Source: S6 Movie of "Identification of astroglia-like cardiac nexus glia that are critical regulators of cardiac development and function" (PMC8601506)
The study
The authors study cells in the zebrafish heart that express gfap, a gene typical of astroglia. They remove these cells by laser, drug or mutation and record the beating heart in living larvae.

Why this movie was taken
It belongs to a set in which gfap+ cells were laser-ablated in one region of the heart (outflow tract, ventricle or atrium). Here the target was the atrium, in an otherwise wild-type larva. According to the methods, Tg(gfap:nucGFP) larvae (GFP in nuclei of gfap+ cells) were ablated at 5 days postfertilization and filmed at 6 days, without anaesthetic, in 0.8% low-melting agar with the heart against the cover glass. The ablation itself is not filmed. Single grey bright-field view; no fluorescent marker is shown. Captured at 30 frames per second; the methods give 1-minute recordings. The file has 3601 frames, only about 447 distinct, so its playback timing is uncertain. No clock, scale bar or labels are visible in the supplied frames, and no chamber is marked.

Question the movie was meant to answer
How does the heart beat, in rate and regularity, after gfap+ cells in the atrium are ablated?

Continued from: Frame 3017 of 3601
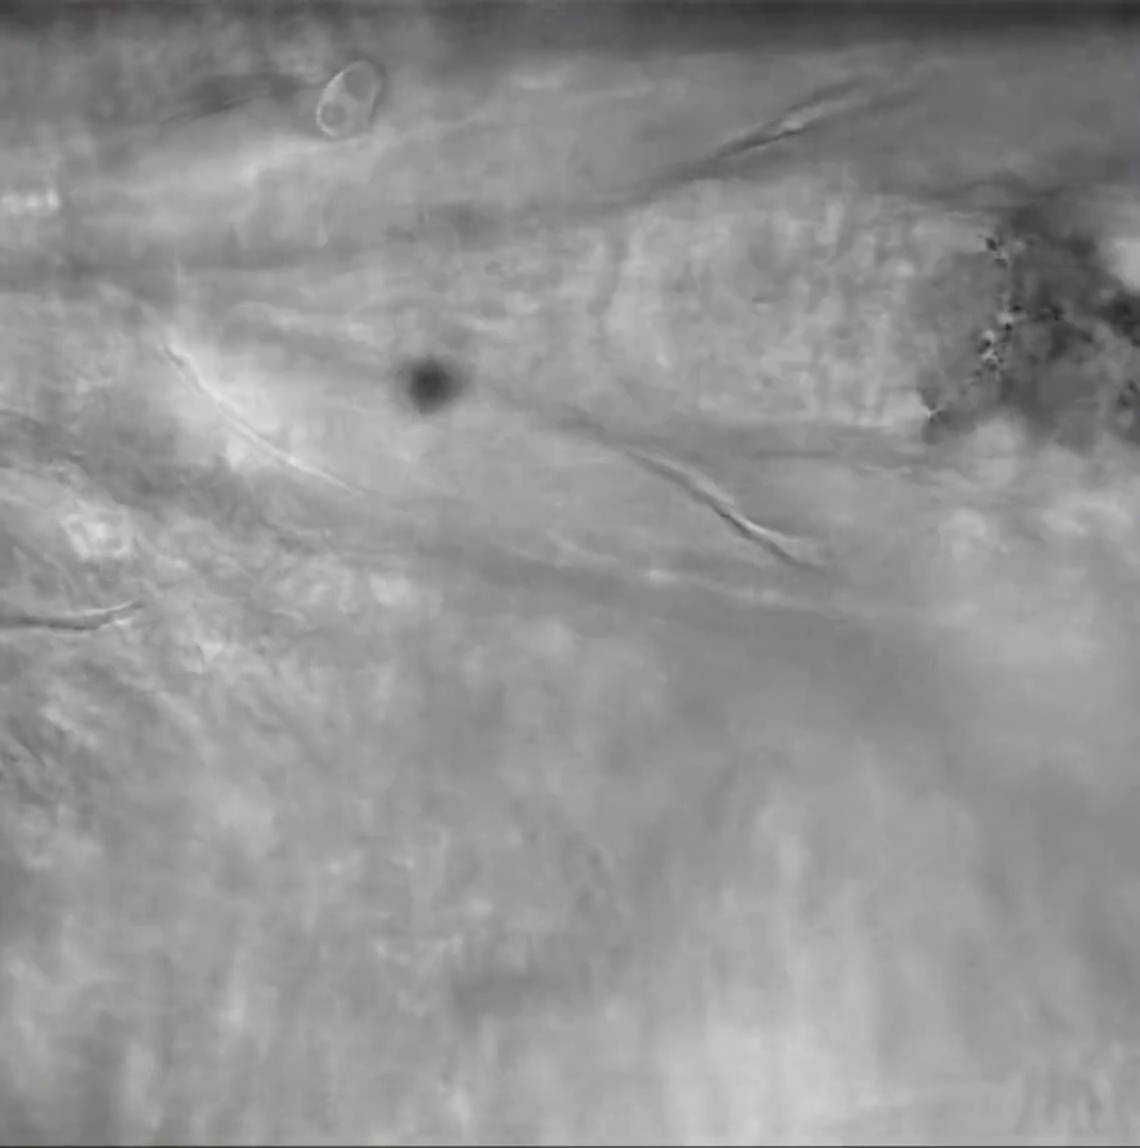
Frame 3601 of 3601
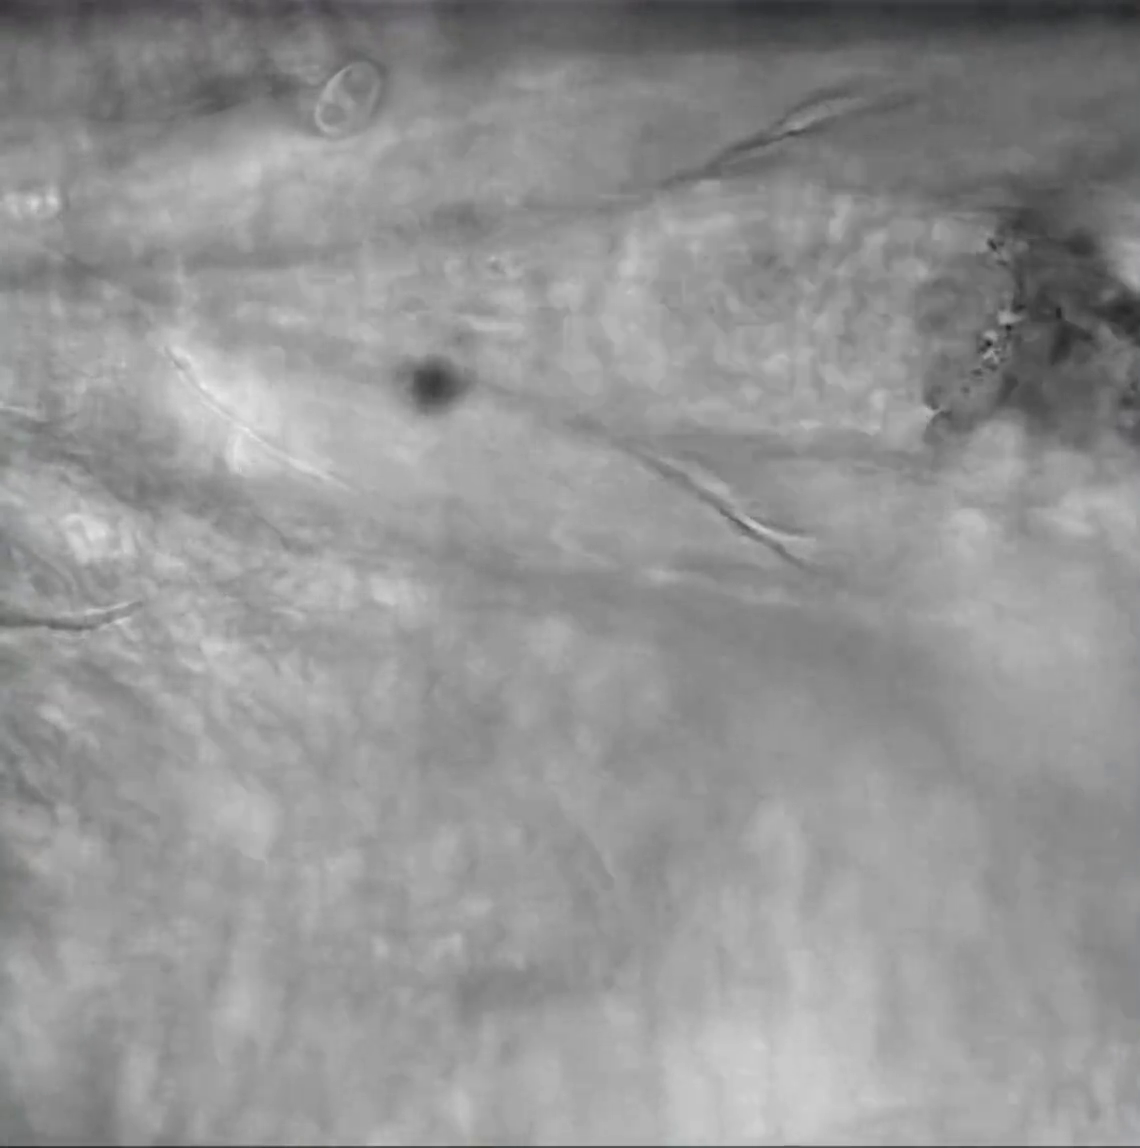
The heart is still cycling as the file ends, so a day after atrial gfap+ cell ablation its cardiomyocytes are still being excited, shortening and relaxing. The ventricle-like chamber starts drawn in, then swells until its blunt end advances and its lower wall meets the oblique fold. Within about 9 file frames most of that expansion has reversed. The drawn-in and filled positions of the wall match those early in the file, giving no sign of dilation or weakening contraction.

The coarse ridges are again most striking at full expansion, as through most of the movie, which fits trabeculae spread apart by blood and seen against it. The tissue beyond the blunt end still darkens as the chamber empties, so ejection into a probable outflow tract continues.

The larva has lain still since about frame 2760, yet the faster beat has lasted, about 21.7 file frames per cycle or 166 per minute if the file spans one minute. One apparent double interval, after frame 3375, contains a repeated picture and is probably a lost image. At about three images per beat, small irregularities could still be missed. Sustained, nearly even pumping is supported; atrioventricular coupling and any ablation effect are not established without a visible atrium and unablated controls.

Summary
The zebrafish heart pumps by sequential contraction: from other work, pacemaker cardiomyocytes near the venous entrance excite the atrium, conduction slows at the atrioventricular canal (PMC4161048), and the ventricle then contracts. Calcium entry drives shortening; calcium removal allows refilling. Autonomic nerves, and possibly gfap+ cells, tune this rhythm.

A day after atrial gfap+ cell ablation, a probably ventricular chamber fills and empties throughout the movie. It darkens and swells as it fills; as it empties, the tissue beyond its blunt end darkens about 0.4 of a cycle later, the order expected if blood is ejected into the outflow tract. The stillness up to about frame 25 is a repeated picture, not a pause. Filled and emptied wall positions are the same early and late, so there is no progressive dilation.

The larva jolts three times between frames 904 and 1200 and many times between about 2030 and 2760, by up to a twentieth of the field, then relaxes almost to its starting position. The altered folds at frame 2425 belong to this movement and are not a cardiac change.

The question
The movie answers this partly. If the file spans one minute, the heart beats at 157–158 per minute through the first half and at about 166 per minute after the second run of movements, inside the 120–180 range given for zebrafish (PMC8533103). Outside the movements the beat keeps one narrow frequency, and typical intervals scatter around 22.5 file frames by little more than the coarse sampling would add. Four intervals look doubled, after frames 1115, 1163, 1963 and 3375. All four contain repeated pictures, so lost images are much likelier than skipped beats. No prolonged arrest or gross arrhythmia is seen, though a single dropped beat inside a repeat, or during the strongest jolts, could hide.

Fine beat-to-beat variability and atrioventricular coupling remain unknown, because there are only about three images per beat and no atrium is identifiable. This larva has no baseline, and the wild-type movie's stalled playback leaves its rate ambiguous (about 160 or 190 per minute), so no effect of ablation, or lack of one, can be concluded.

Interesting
First, the beat speeds up by about 5% across the second run of movements and stays faster after the larva is still. Arousal that raises sympathetic drive or withdraws vagal tone could do this, which would suggest that autonomic control of the pacemaker survives atrial gfap+ cell loss; uneven playback timing could also mimic it. Confidence is moderate in the change in file time and low in its cause. Time-stamped recordings with touch-evoked movement, with and without adrenergic and muscarinic blockers, in ablated, off-target-ablated and unablated larvae would test it.

Second, the jolts start abruptly and relax slowly, and carry pigment, body wall and heart together. Jaw or trunk muscles probably twitch and the tissue recoils elastically; I am fairly sure of tissue movement, less of its source. Paralysing skeletal muscle with α-bungarotoxin should abolish it, and would show whether the faster beat needs the movement itself.

Third, the probable outflow tract darkens as the ventricle empties. In fish the bulbus arteriosus expands to absorb each ejection and recoils to smooth flow to the gills (PMC8596013), and cardiac gfap+ cells are reported to reside in the outflow tract (PMC12909670). Ejection looks preserved here, but darkening is not a volume. Fast volumetric imaging of both chambers and the outflow tract could measure stroke volume and coupling beat by beat.

